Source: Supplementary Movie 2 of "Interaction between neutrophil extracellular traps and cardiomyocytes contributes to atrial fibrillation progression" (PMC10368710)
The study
The authors investigate whether neutrophil extracellular traps (DNA and protein networks released by neutrophils) are connected with atrial fibrillation, using patient samples, rats and cultured cells. Fast electrical pacing of cultured heart muscle cells serves as their in vitro model of atrial fibrillation.

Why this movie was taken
It documents the pacing model. Cardiomyocytes isolated from newborn Sprague-Dawley rats, in a 6-well plate, are stimulated with a C-Pace EP culture stimulator (40 V, 10 ms pulses) at 1 Hz (label "Normal pacing", the control) or 6 Hz (label "Tachy-pacing"). The images appear to be transmitted light in a round field of view; no fluorescent marker is mentioned. The two conditions appear one after the other, in different fields: the first frame is labelled normal pacing and the last tachy-pacing. No clock or scale bar is visible in these frames; playback speed and the time since pacing began are not stated.

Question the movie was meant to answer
How do the cultured cardiomyocytes look and behave under each of the two pacing rates?

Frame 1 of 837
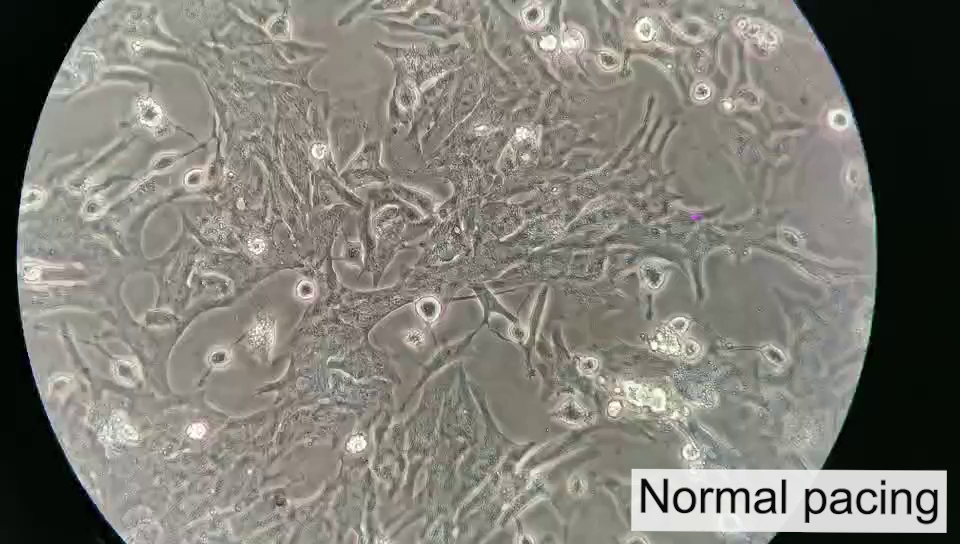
These are heart muscle cells from newborn rats, probably with some fibroblasts, which usually persist in such preparations and cannot be told apart reliably here. In cardiomyocytes generally, a field pulse depolarises the membrane, sodium channels fire an action potential, and calcium entering through L-type channels triggers further release from the sarcoplasmic reticulum. Myofilaments then shorten, and the cell relaxes as SERCA and sodium-calcium exchange clear the calcium. Gap junctions pass excitation between touching cells, and neonatal myocytes can also beat on their own. The experiment probes this cycle's limits: 1 Hz allows a full second per beat, whereas 6 Hz allows about 167 ms, shortening the time for calcium removal and refilling, as in a fibrillating atrium.

Under the control rate, the culture is attached and spread but not a continuous sheet. Elongated and branched cells pack into a central mat whose strands reach outward around smooth-edged, apparently cell-free gaps, so mechanical and electrical contact probably runs along these strands. Near the edge, one compact cell holds on by a thin process bridging a gap. Scattered rounded, phase-bright cells and granular clumps are probably poorly attached, dying or dead. One still frame cannot show whether the cells are beating or following the stimulator.

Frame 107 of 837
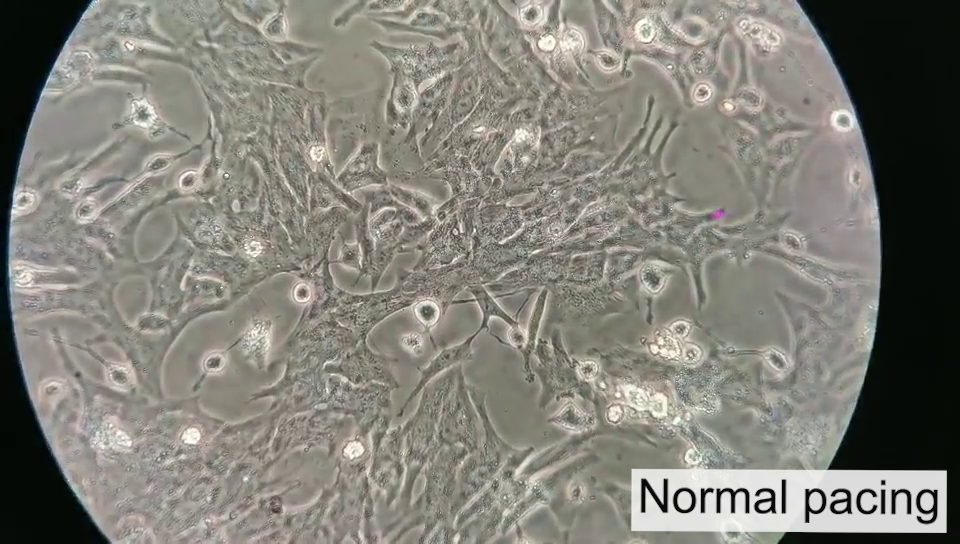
The culture is beating. Strands of the mat draw together and recoil about eight times, most clearly near frames 29, 43, 65, 73, 83, 93 and 103, with a weaker twitch near frame 13. Each twitch displaces cells by only a small fraction of their width, so it is easily lost in the shifts of the whole view. It shows when neighbours are compared: parts of the mat are pulled in different directions at the same moment, while the rounded and granular cells lying free in the large gap hardly move. Opposite sides of the mat twitch together, so excitation probably spreads through coupled cells, the pulses reach them all at once, or both.

The rhythm is uneven, with beats 8 to 22 frames apart. At ordinary video speed, 30 frames a second, the stimulator would give three or four pulses here, so the cells beat more often than they are paced. Neonatal myocytes elsewhere beat spontaneously and irregularly, and can add spontaneous beats during slow pacing (PMC5431527); that is probably happening here. No cell visibly detaches, rounds up or migrates.

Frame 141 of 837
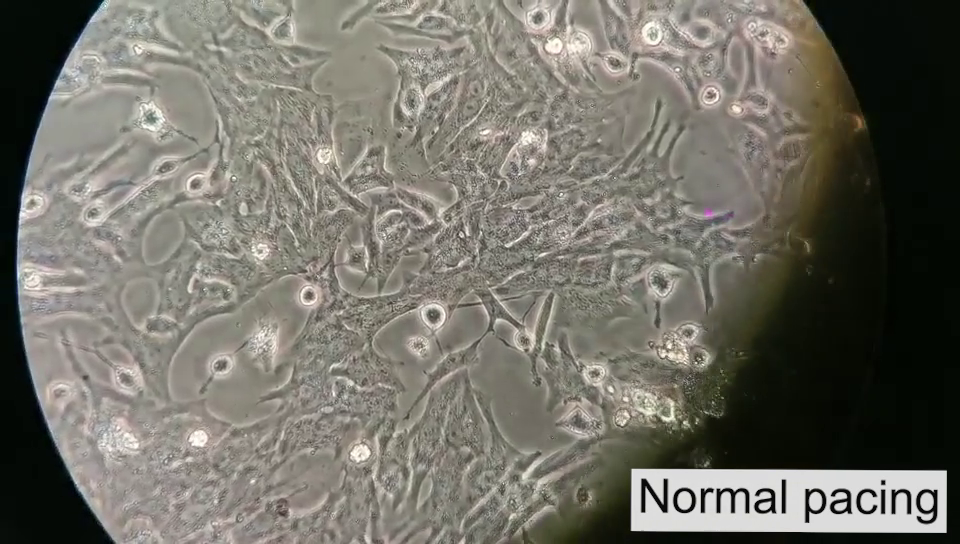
The network pauses, then gives one strong twitch. After the run of closely spaced beats, the mat rests for about 30 frames before its strands pull together near frame 133. Shortening takes two or three frames and relaxation about six, roughly a third of a second in all at ordinary video speed, a plausible time for a neonatal myocyte to release calcium and clear it again. The outlines then return to rest, so no contraction is left behind.

Beats near frames 13, 43, 73, 103 and now 133 are evenly spaced by 30 frames, which would be one second. They are probably the answers to the 1 Hz pulses, and the beats between them spontaneous extras, although the pulses themselves are not marked in the movie.

The Y-shaped cell still bridges its opening and moves little with the beat. The taut processes and smooth gap edges suggest steady tension, probably from actomyosin pulling on adhesions, beneath the twitches. A shadow from the viewing optics then sweeps over the cells at one margin, which have not died or detached.

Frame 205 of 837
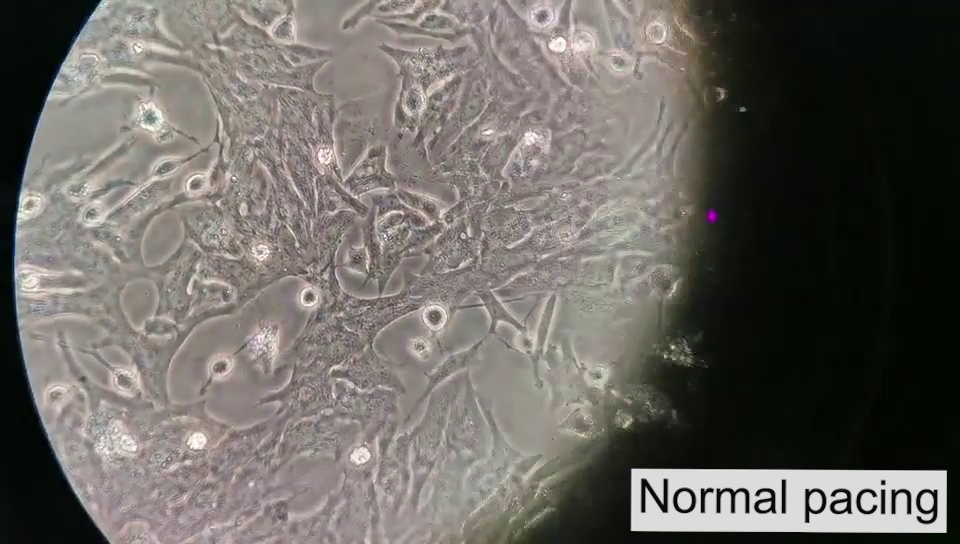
The network beats twice, near frames 159 and 193, with full rest between. The first twitch relaxes slowly, with a shoulder near frames 163 to 167. A pulse due about 30 frames after the beat at 133 would arrive then, so it may have met cells still recovering from a spontaneous beat and produced only a small second contraction, though the shoulder alone cannot prove this. The second twitch falls where the following pulse would be expected, which again fits capture.

The strands, Y-shaped cell and gap margins return to the same arrangement after each beat. The compact cell at the margin briefly comes back into view, still anchored by its thin process, before the viewing shadow covers it again, so its disappearance was optical.

Several rounded, phase-bright cells stay put, and one in a large gap has fine processes reaching outward. Truly loose cells would probably drift with the medium, so at least some are tethered. I would therefore soften my first note: rounding and brightness mainly show that a cell is thick and poorly spread, and some of these cells may be alive.

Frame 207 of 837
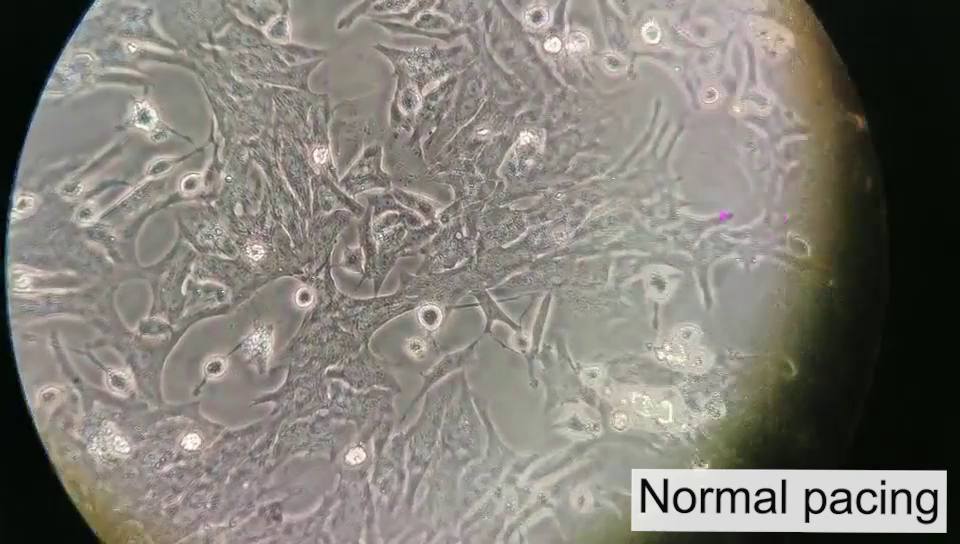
The network is at rest between beats, and nothing in the cells visibly changes. The last twitch ended a few frames earlier, and the mat's strands now hold their relaxed positions. These two frames are less than a tenth of a second apart at ordinary video speed, so even a twitch in progress would be caught only in part. The rest itself is informative: after each beat the myocytes let go fully, so calcium is presumably being cleared well enough for the myofilaments to relax.

The viewing shadow lifts from the margin, and the compact cell reappears at its edge, still anchored by the same thin process beside the same granular clump. Beyond it, strands of elongated cells continue around further smooth-edged gaps, so the network, and probably its paths for force and current, extends past the central mat.

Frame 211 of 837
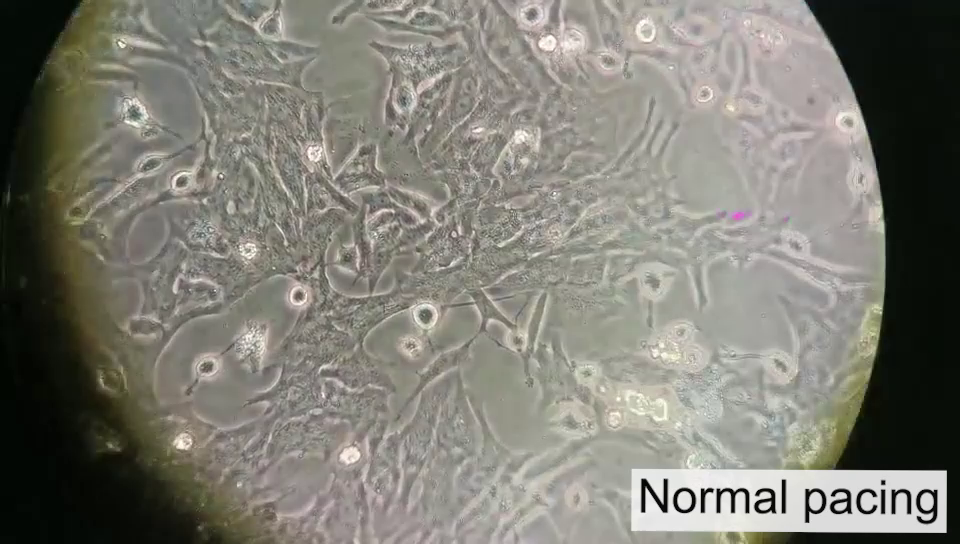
The network stays at rest, with no twitch in these few frames. The strands keep their relaxed positions and the Y-shaped cell still bridges its opening. The rounded cell in the large gap keeps its processes, and the granular cell beside it reaches toward it with a thin spike. The viewing shadow crosses to the other side, so the dimming of the anchored compact cell and its granular clump there is not detachment or death.

On the newly lit side, elongated cells and rounded, phase-bright cells border more cell-free space, and another compact cell extends a long, thin process across a gap. Patchy coverage therefore reaches this side too, leaving narrow bridges as possible paths for force and current.

The cells shift in one direction together, graded smoothly toward the darkening margin. During a beat, by contrast, neighbouring parts of the mat are drawn in different directions and released, so this shift is the optics and not contraction.

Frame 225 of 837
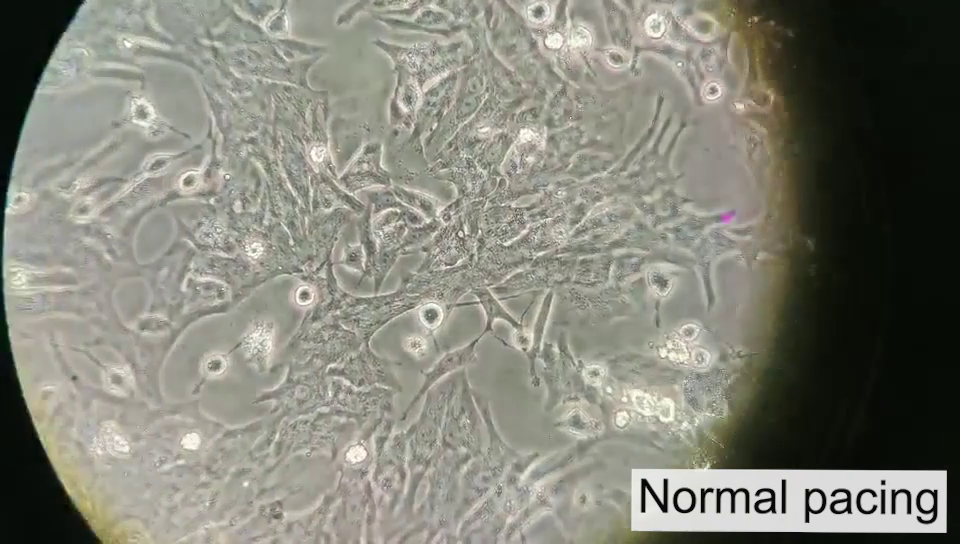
The network beats twice in quick succession, near frames 216 and 225, so the second view catches the mat contracted. The two twitches are about a third of a second apart at ordinary video speed, and the strands had almost fully relaxed before the second began. The later beat falls where the next 1 Hz pulse would be expected, while the earlier one comes too soon and is probably spontaneous. That the cells answer again so quickly means they had recovered their excitability within about nine frames.

The rounded and granular cells in the large gap keep their spacing through both beats, and the process between them stays straight. They hardly share in the mat's motion, so they are either not contracting or too weakly linked to the mat to be pulled by it. The compact cell near the margin is lit again, still anchored by its long process next to its granular clump; its dimming was only the viewing shadow, which now covers the opposite side.

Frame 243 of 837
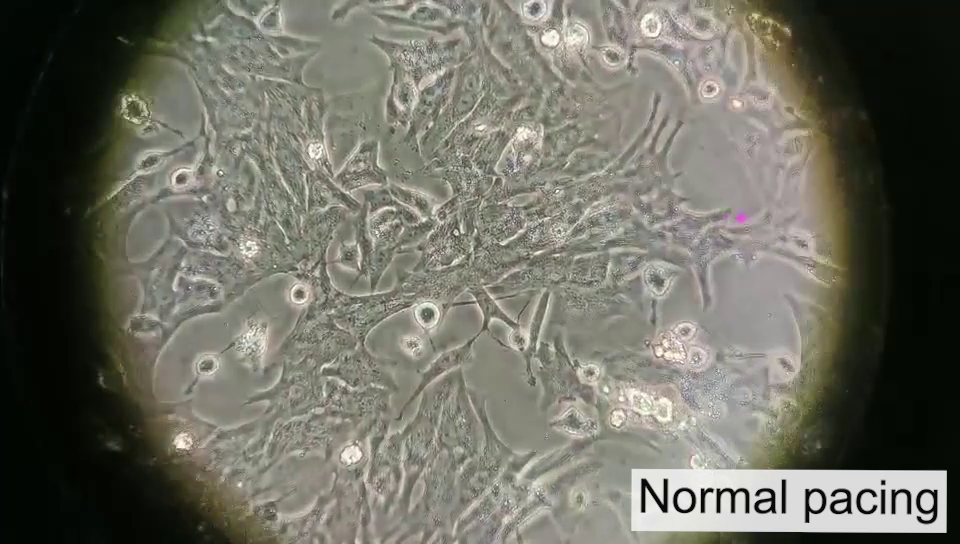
The network relaxes from its last twitch within about four frames and then rests. No further beat comes in this interval, so after two beats close together the mat falls quiet for at least a dozen frames. Such unevenness suggests that a spontaneous pacemaker site fires irregularly alongside the stimulator. Relaxation is again complete: the strands return to their resting positions and none stays pulled in.

As the viewing shadow retreats from one side, it uncovers the compact cell beyond the granular clump. This cell still clings to the border of a wide gap, with its thin, straight process reaching back toward the clump, so its disappearance was not detachment. Beyond it, strands from the mat continue as slender cells between two gaps, again suggesting that force and current may have only narrow routes through this side. A tapered process hanging from one of these strands, its tip apparently free in the gap, looks narrower only while the shadow crosses it.

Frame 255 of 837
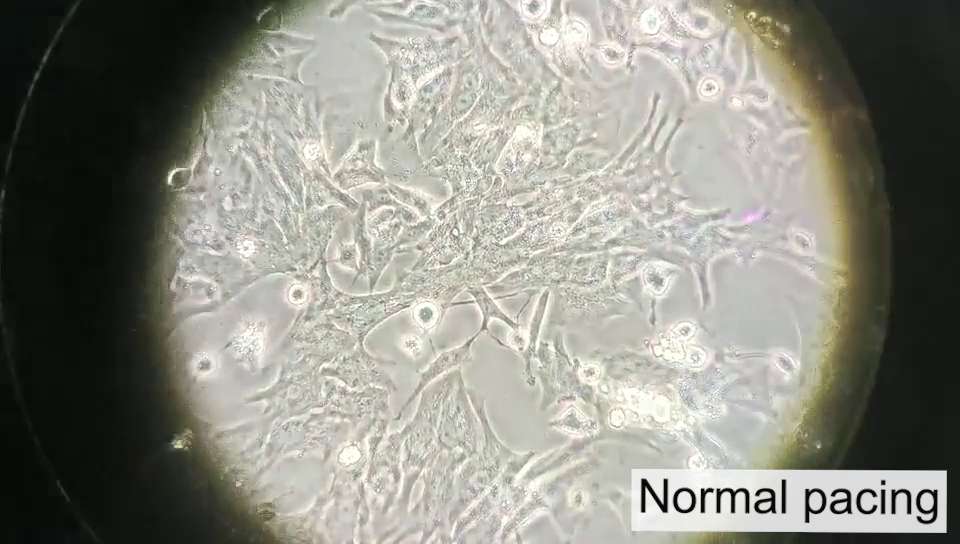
The network beats once, near frame 250, and is still relaxing at the end of the interval. The twitch comes about 25 frames after the last one, slightly before the next 1 Hz pulse would be due, so it is probably spontaneous, and the pulse may then have found the cells refractory. It also relaxes more slowly than most.

The compact cell and its granular clump on the opposite side have passed behind the viewing shadow again. The rounded cell by the neighbouring strand shows only a bright rim at the shadow's edge, which is a lighting effect and not swelling or blebbing. The process linking the rounded cell and the granular cell in the large gap fades as the light brightens, but the two keep their spacing, so this is not retraction.

Cells overloaded with calcium would probably shorten and stay short, pulling strands thin and widening the gaps. The mat has now twitched about fourteen times and relaxed after each beat, so there is no sign of contracture.

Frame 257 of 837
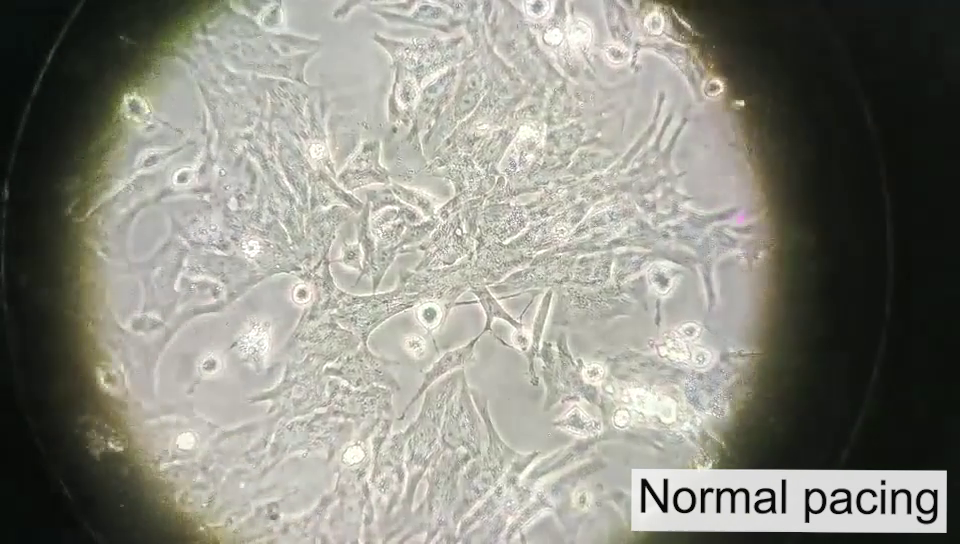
The network is finishing its relaxation from the last beat. This interval is probably well under a tenth of a second, so it holds only a slice of that recoil, but the mat's strands move further back toward their resting positions, as expected when calcium falls and crossbridges let go.

The viewing shadow has withdrawn from one side, and the cell that showed only a bright rim is now a whole, rounded, phase-bright cell beside its strand, confirming that it was neither swelling nor blebbing. Beyond it lies a spindle-shaped cell drawn out into long processes, and thin cell borders curve around oval, apparently empty spaces. A compact cell sits where these borders meet, a geometry that fits sustained tension along narrow bridges.

In the large gap, the rounded and granular cells keep their spacing while the mat moves. The outer part of the granular cell's spike is lost against the overbright background, so its shorter look here is not retraction.

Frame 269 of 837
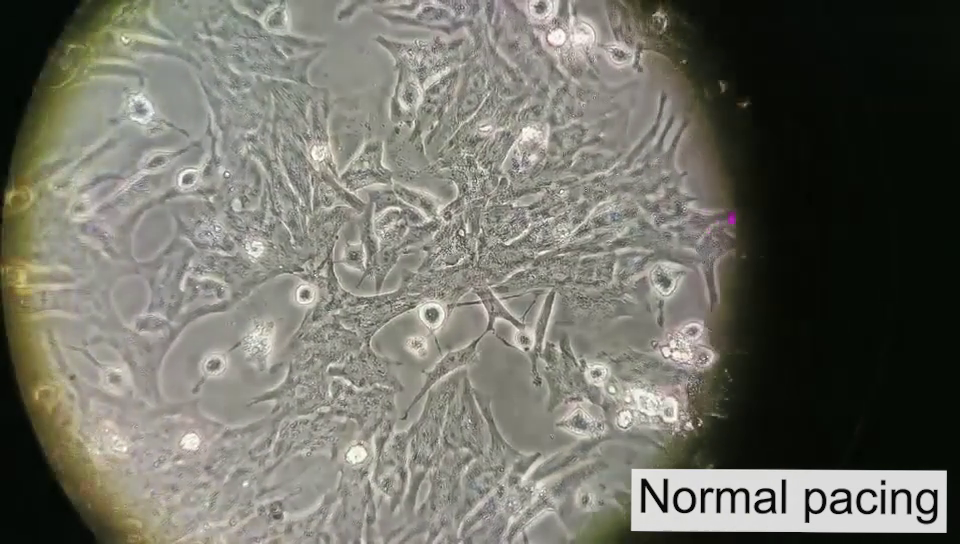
The network beats again: its strands begin to pull near frame 264, peak near 267, and are still partly contracted at the end of the interval. The last beat came about 17 frames earlier, so the rhythm is again quicker than one beat per second at ordinary video speed, and this twitch falls between the times expected for pulses. It is probably a spontaneous beat, and the mat shortens in it much as it does in the beats that fit the pulses.

As the viewing shadow leaves one margin, the compact cell there is still anchored by its long, thin process beside the granular clump. More rounded cells come into view beyond it, so this side has no visible detachment.

In the large gap, a fine process shows clearly against the dimmer background, running from the granular cell to the rim of the rounded cell. Contact at the tip is not certain, and nothing here shows whether it carries current. The two cells keep their spacing and the process stays straight through the beat, so neither is visibly pulling on the other.

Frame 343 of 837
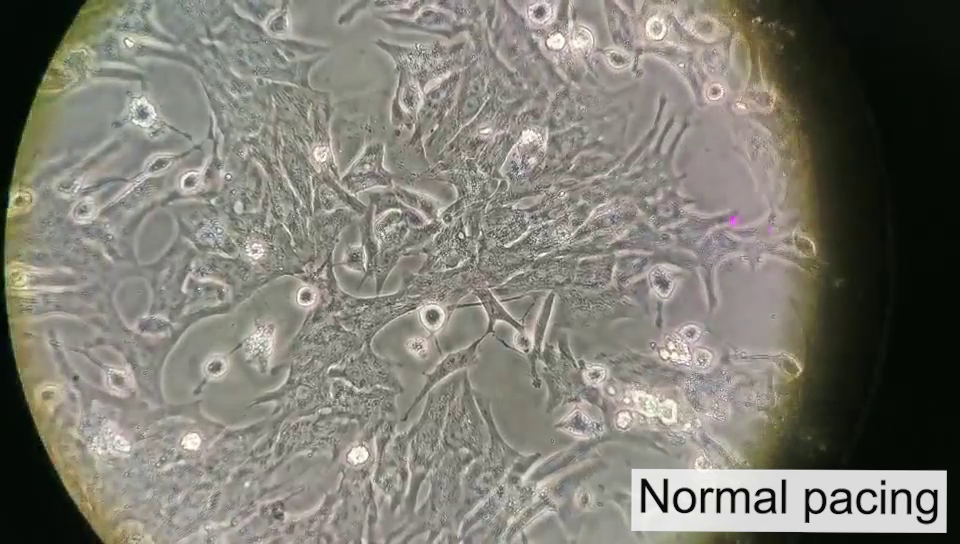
The network relaxes, then beats three times, near frames 285, 302 and 315, rests for almost 30 frames, and is starting another twitch as the interval ends. The beats near 285 and 315, and the one now starting, are about 30 frames apart and fit the 1 Hz pulses that earlier beats also fitted. The beat near 302 lies midway between them and is probably spontaneous. The control cells therefore seem to follow the stimulator without being governed by it alone.

As the viewing shadow withdraws from one side, the central mat can be followed outward as a bundle of elongated cells between two wide gaps, toward a compact cell at the shadow's edge. The long-process cell beyond the granular clump is still attached. If the bundle's cells are coupled, it is probably one of the main routes for current and force on this side.

The tapered process hanging from this bundle now lies fully in the light, and its tip does appear to end free in the gap. It keeps its length and outline, so beating does not visibly retract it.

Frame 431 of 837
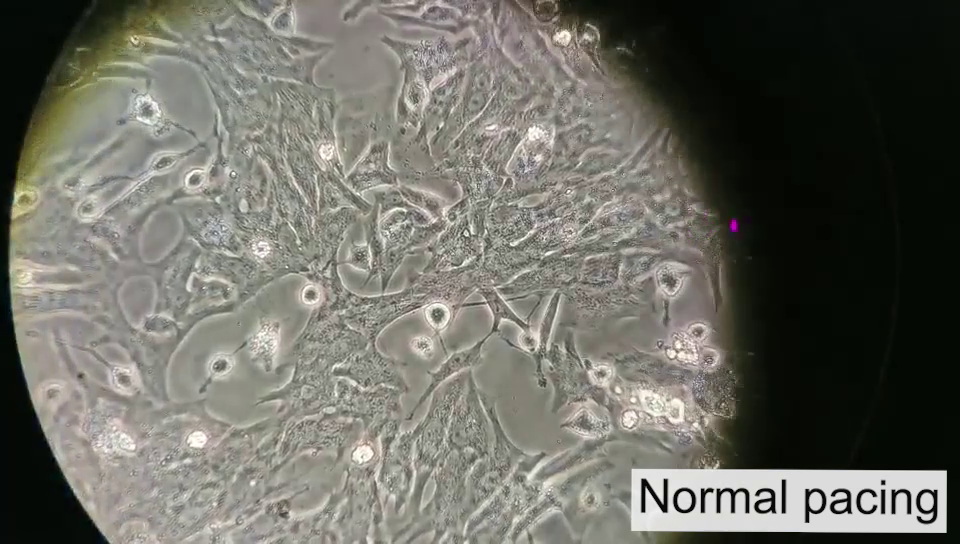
The network beats singly near frame 347, then in two close pairs, near 369 and 375 and near 399 and 405. In each pair the second twitch starts before the first has fully relaxed and is weaker. The second beats keep the 30-frame spacing, so each pair is probably a spontaneous beat overtaken by the next 1 Hz pulse. A second contraction that builds on the first is what incomplete relaxation looks like in these cells, and its weakness fits calcium release that has not fully recovered. After frame 405 the mat relaxes completely and rests.

When the light reaches further, the bundle between the two wide gaps can be followed past its compact cell as slender, branching cells that border the lower gap, and broad, thinly spread cells close the far side of the upper gap. Some of these flat cells may be fibroblasts, which in other cultures conduct passively at best, so continuous contact need not mean continuous excitation. The viewing shadow then hides this region, so the cells' disappearance is not detachment.

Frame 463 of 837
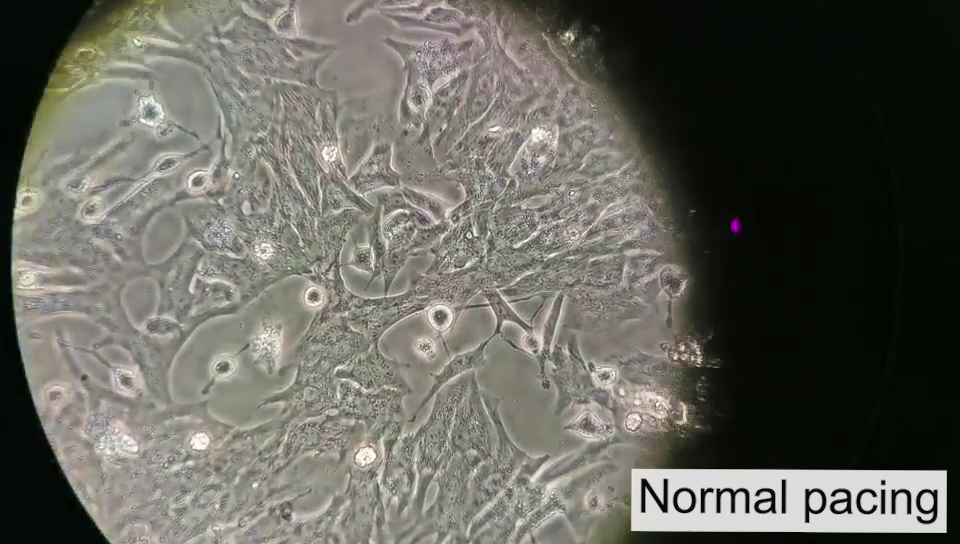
The network beats once, near frame 436, about 30 frames after the previous beat, and then rests to the end of the control segment. This is what plain 1 Hz capture should look like if playback is near 30 frames a second: one quick twitch, full relaxation and a long pause. With the spontaneous extras, the control has beaten about two dozen times over roughly fifteen seconds, or about 1.6 beats per second, at intervals from 6 to 36 frames. The 1 Hz label therefore describes the stimulus, while the cells beat faster and less evenly.

The Y-shaped cell holds its outline and the gap it spans keeps its shape, so there is no contracture. The tapered process fades and returns with the viewing shadow and keeps its length whenever it is lit. At the end, the compact cell beside it loses its bright halo and the granular clump is partly hidden; the compact cell's short process still hangs below it, so this is edge lighting rather than flattening, lysis or detachment.

